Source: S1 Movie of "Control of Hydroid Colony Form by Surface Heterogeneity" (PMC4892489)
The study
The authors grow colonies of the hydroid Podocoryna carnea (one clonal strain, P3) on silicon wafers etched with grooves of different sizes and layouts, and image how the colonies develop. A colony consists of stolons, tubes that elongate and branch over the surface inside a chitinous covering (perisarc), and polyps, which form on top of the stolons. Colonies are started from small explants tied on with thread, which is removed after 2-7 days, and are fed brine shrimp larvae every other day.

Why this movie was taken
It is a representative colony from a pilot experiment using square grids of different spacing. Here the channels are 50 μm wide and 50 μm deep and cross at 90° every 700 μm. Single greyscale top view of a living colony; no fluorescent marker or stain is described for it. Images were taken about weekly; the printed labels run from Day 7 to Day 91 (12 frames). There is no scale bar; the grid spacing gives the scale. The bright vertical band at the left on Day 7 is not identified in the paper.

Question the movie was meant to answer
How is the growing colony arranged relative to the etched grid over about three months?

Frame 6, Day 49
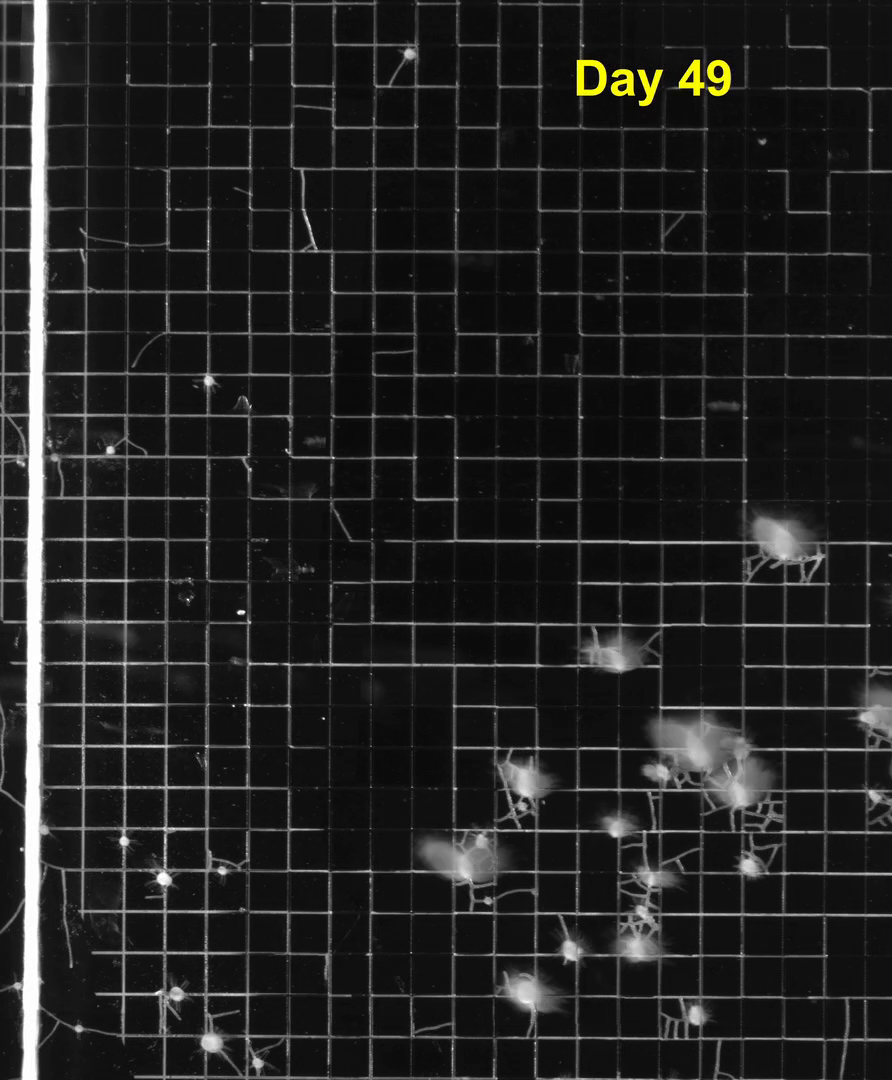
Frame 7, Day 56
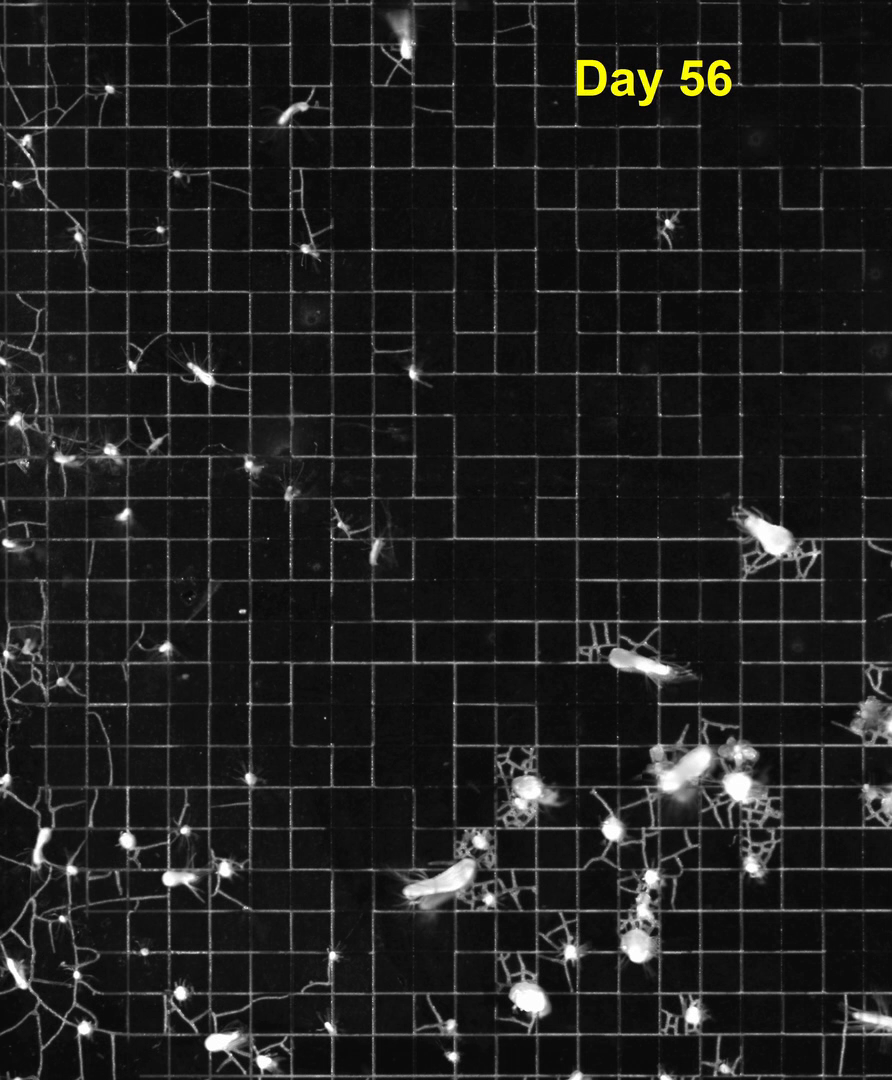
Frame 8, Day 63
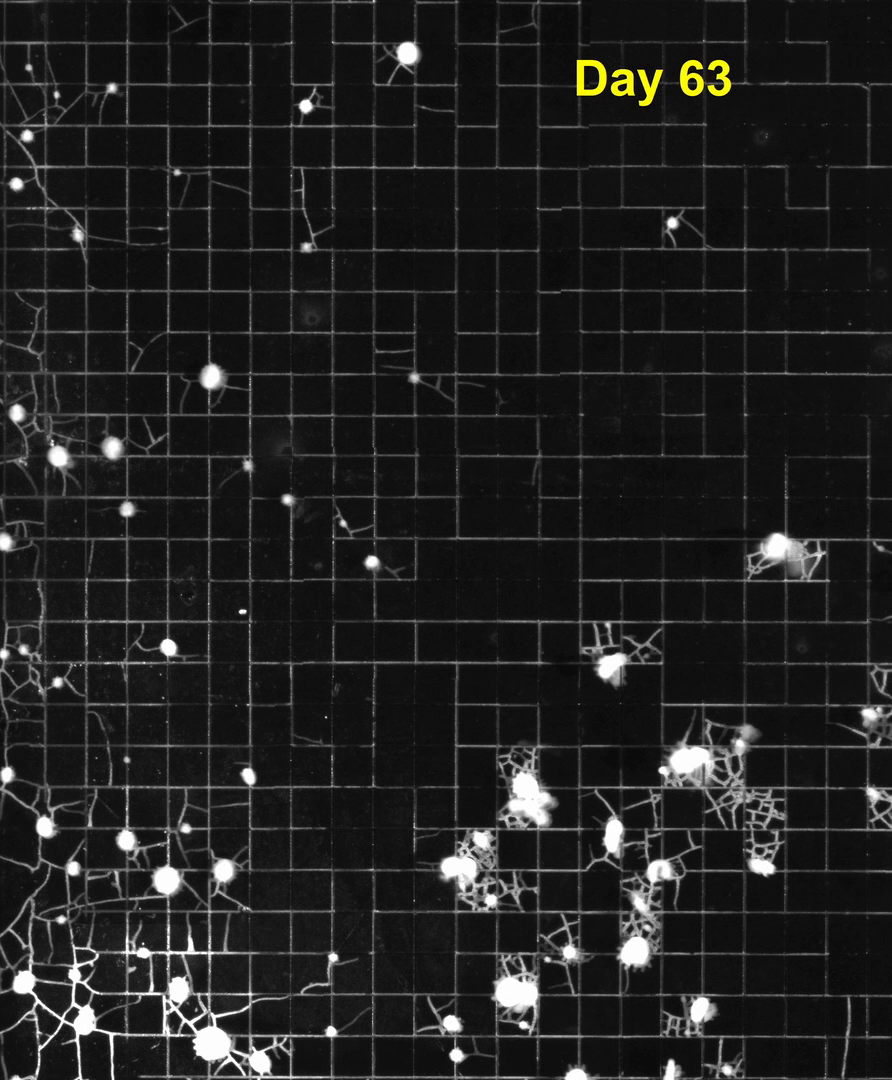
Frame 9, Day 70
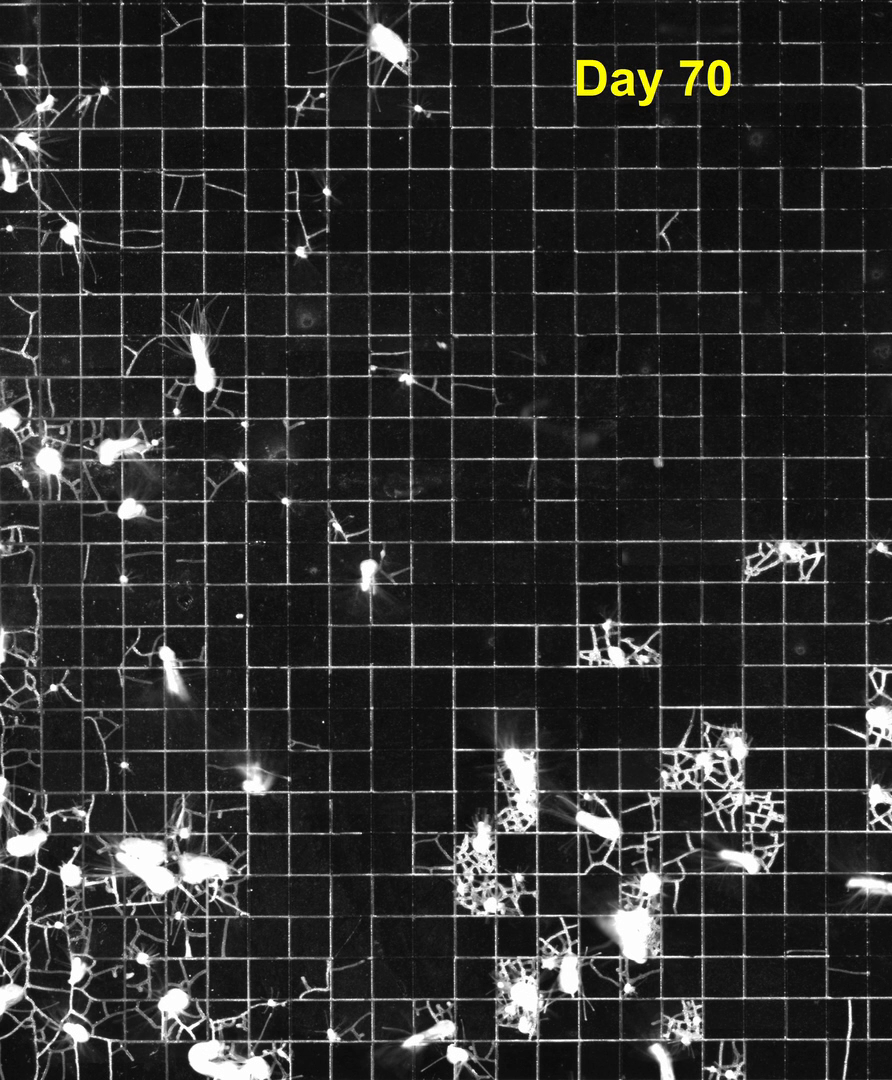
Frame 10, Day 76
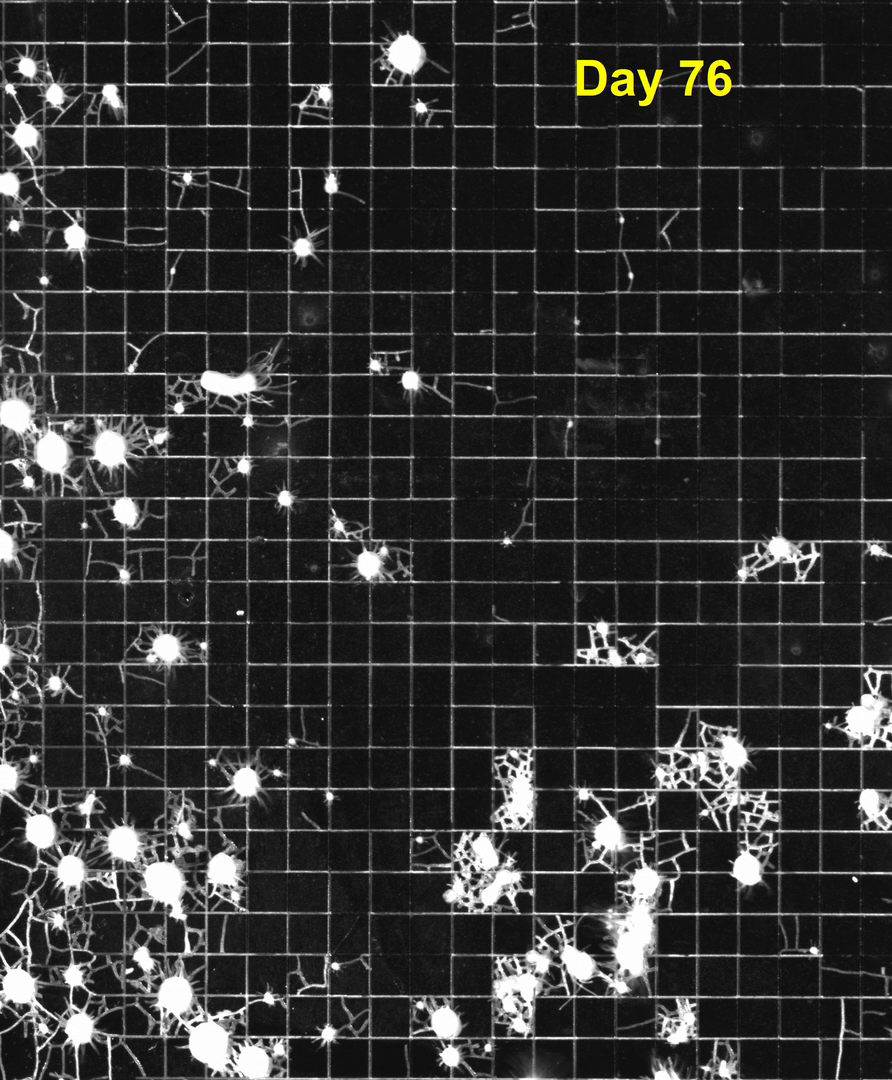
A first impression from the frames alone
A mesh fills one side of a channel while the other side stays empty for weeks. Frames: this mesh keeps a straight edge along one occupied channel from about Day 56 to Day 91. The area immediately across that channel remains dark, with few or no plateau tubes and apparently few occupied cross-channels, although dense meshes lie nearby. Inference: an occupied channel may act as a sink or boundary, because plateau tips drop in or fuse and few sprouts leave on the far side. Sprouting could then be polarised along a single stolon. If empty channels truly adjoin the mesh, saturation of all available channels is also not needed for infill.

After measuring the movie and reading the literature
Hydroid tube meshes often stop at etched channels
In one hydroid colony on a silicon grid, tubes on the flat squares continue across an etched channel about half as often as across the middle of a square, so a full square can border a bare one for weeks, whether or not the channel holds a tube.

No tip was filmed reaching a channel, so what follows is a pattern with an inferred cause, counted in one colony.

A hydroid colony on etched silicon first runs its stolons along the channels; later, polyps send tubes over the flat squares. The first reader saw one mesh with a straight lower edge and a dark strip beyond. That is correct. Two squares are half to two-thirds covered from Day 70 to Day 91, while the squares below hold nothing until one tube appears on Day 91. The dark strip is not a lighting effect: its lower channel is empty in 12 of 12 frames, although the same channel is bright just to the right. Tubes can therefore spread onto plateaus before all channels are filled.

The pattern goes beyond one mesh. Tubes lie on both sides of a channel in 317 of 1,331 strips, against 468 of 965 equally spaced strips inside squares. Counting each place once gives 172/567 against 252/497, and the gap holds at all nine thresholds. The fence leaks and is not lasting: of empty squares beside a dense one on Day 56, only 14 of 41 were still empty on Day 91, and they filled sooner than squares farther away.

The reader's explanation needs changing. Occupied channels are not special: 281/1184 were bridged, against 36/147 empty ones; a difference of about 0.1 either way is not excluded. One tube suggests why. Between Days 84 and 91 it met an empty channel segment, which then lit up on both sides of the contact, with nothing beyond. I infer that empty grooves capture tips and occupied ones stop them by fusion. Polarised sprouting is not shown: small polyps on channels were one-sided 9 to 6, then 13 to 7, a possible mild bias.

A second layout agrees, without a matched control. In the Yale Y movie the flat strip inside the outer line is 29-40% covered by Day 179, and the wafer outside 0-5%; stained perisarc agrees. The 150 µm grid cannot test this. Fig 5 shows stolons crossing closely spaced grooves.

The source paper states groove preference, fusion on contact and sprouting from polyp bases, and its Fig 6B shows the bounded meshes. It neither says nor measures that channels fence them in, and six searches found no other report. What is left is a modest count, expected from known rules. Filming tips at empty and occupied channels would settle the cause.

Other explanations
1. The OCCUPIED channel is the special sink or boundary (first reader). For: the named mesh lies against occupied channels. Against: no difference from empty channels (281/1184 v 36/147; interval -0.09 to +0.11). About 15% as main cause; fusion surely contributes.
2. Sprouting polarised along one side of a stolon. For: the first sprouts at this polyp all go upward (Days 28-42); at small polyps on a channel between nodes, one-sided 9 and two-sided 6 (Day 63), then 13 and 7 with 1 on neither (Day 76). Against: two-sided cases are common; tentacles and leaning polyps add error; no chance model was run. Not excluded as a mild bias; about 10% as main cause.
3. Local surface defect in the void. For: its lower channel is empty in 12 of 12 frames. Against: a tube enters the void square on Day 91. About 10%; not excluded for the channel itself.
4. Lighting or focus artefact. Against: the same channel is bright on one side and dark on the other in all 12 frames. Under 5%.
5. Distance from a polyp. Meshes surround polyps, so empty squares may be unfed; it contributes, and empty squares beside a mesh do fill sooner. It does not explain breaks at channels rather than mid-square. About 10% as sole cause.

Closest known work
PMC4892489 (source, opened) is the nearest: it states groove preference, fusion on contact, polyp-base sprouting and colonies conforming to the logo. Left as new: a count showing that channels break up plateau tubes, and that empty and occupied channels do so about equally.
PMC3743812 (opened at passages): several stolons join at one polyp base in P. carnea; no grooves or boundaries.
PMC4659590, PMC4567339, PMC4582120, PMC7098123 (listings only): Podocoryna/Hydractinia stolon tips, transport, biology; nothing on channel-bounded meshes in the openings.
PMC7481688, PMC8092280 (listings only): fungal hyphae in microchannels, a distant analogue.

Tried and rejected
- Occupied channels specially blocking: no difference from empty ones at any of five cut-offs.
- Polarised sprouting as a rule: 22 one-sided, 13 two-sided, 1 neither over two dates, with some polyps possibly counted twice.
- Lasting emptiness as a rule: 14/41 still empty after five weeks.
- Threshold artefact: the contrast holds at all nine settings.
- One of 12 frame-by-orientation intervals touched 0.00 (Day 70, horizontal).
- Automatic outer-line search in S3 locked onto the inner grid edge in some frames; replaced by fixed windows.
- Days 56-63 fill in the void squares: discarded, leaning polyp.
- S2 as a repeat: no comparable plateau mesh.

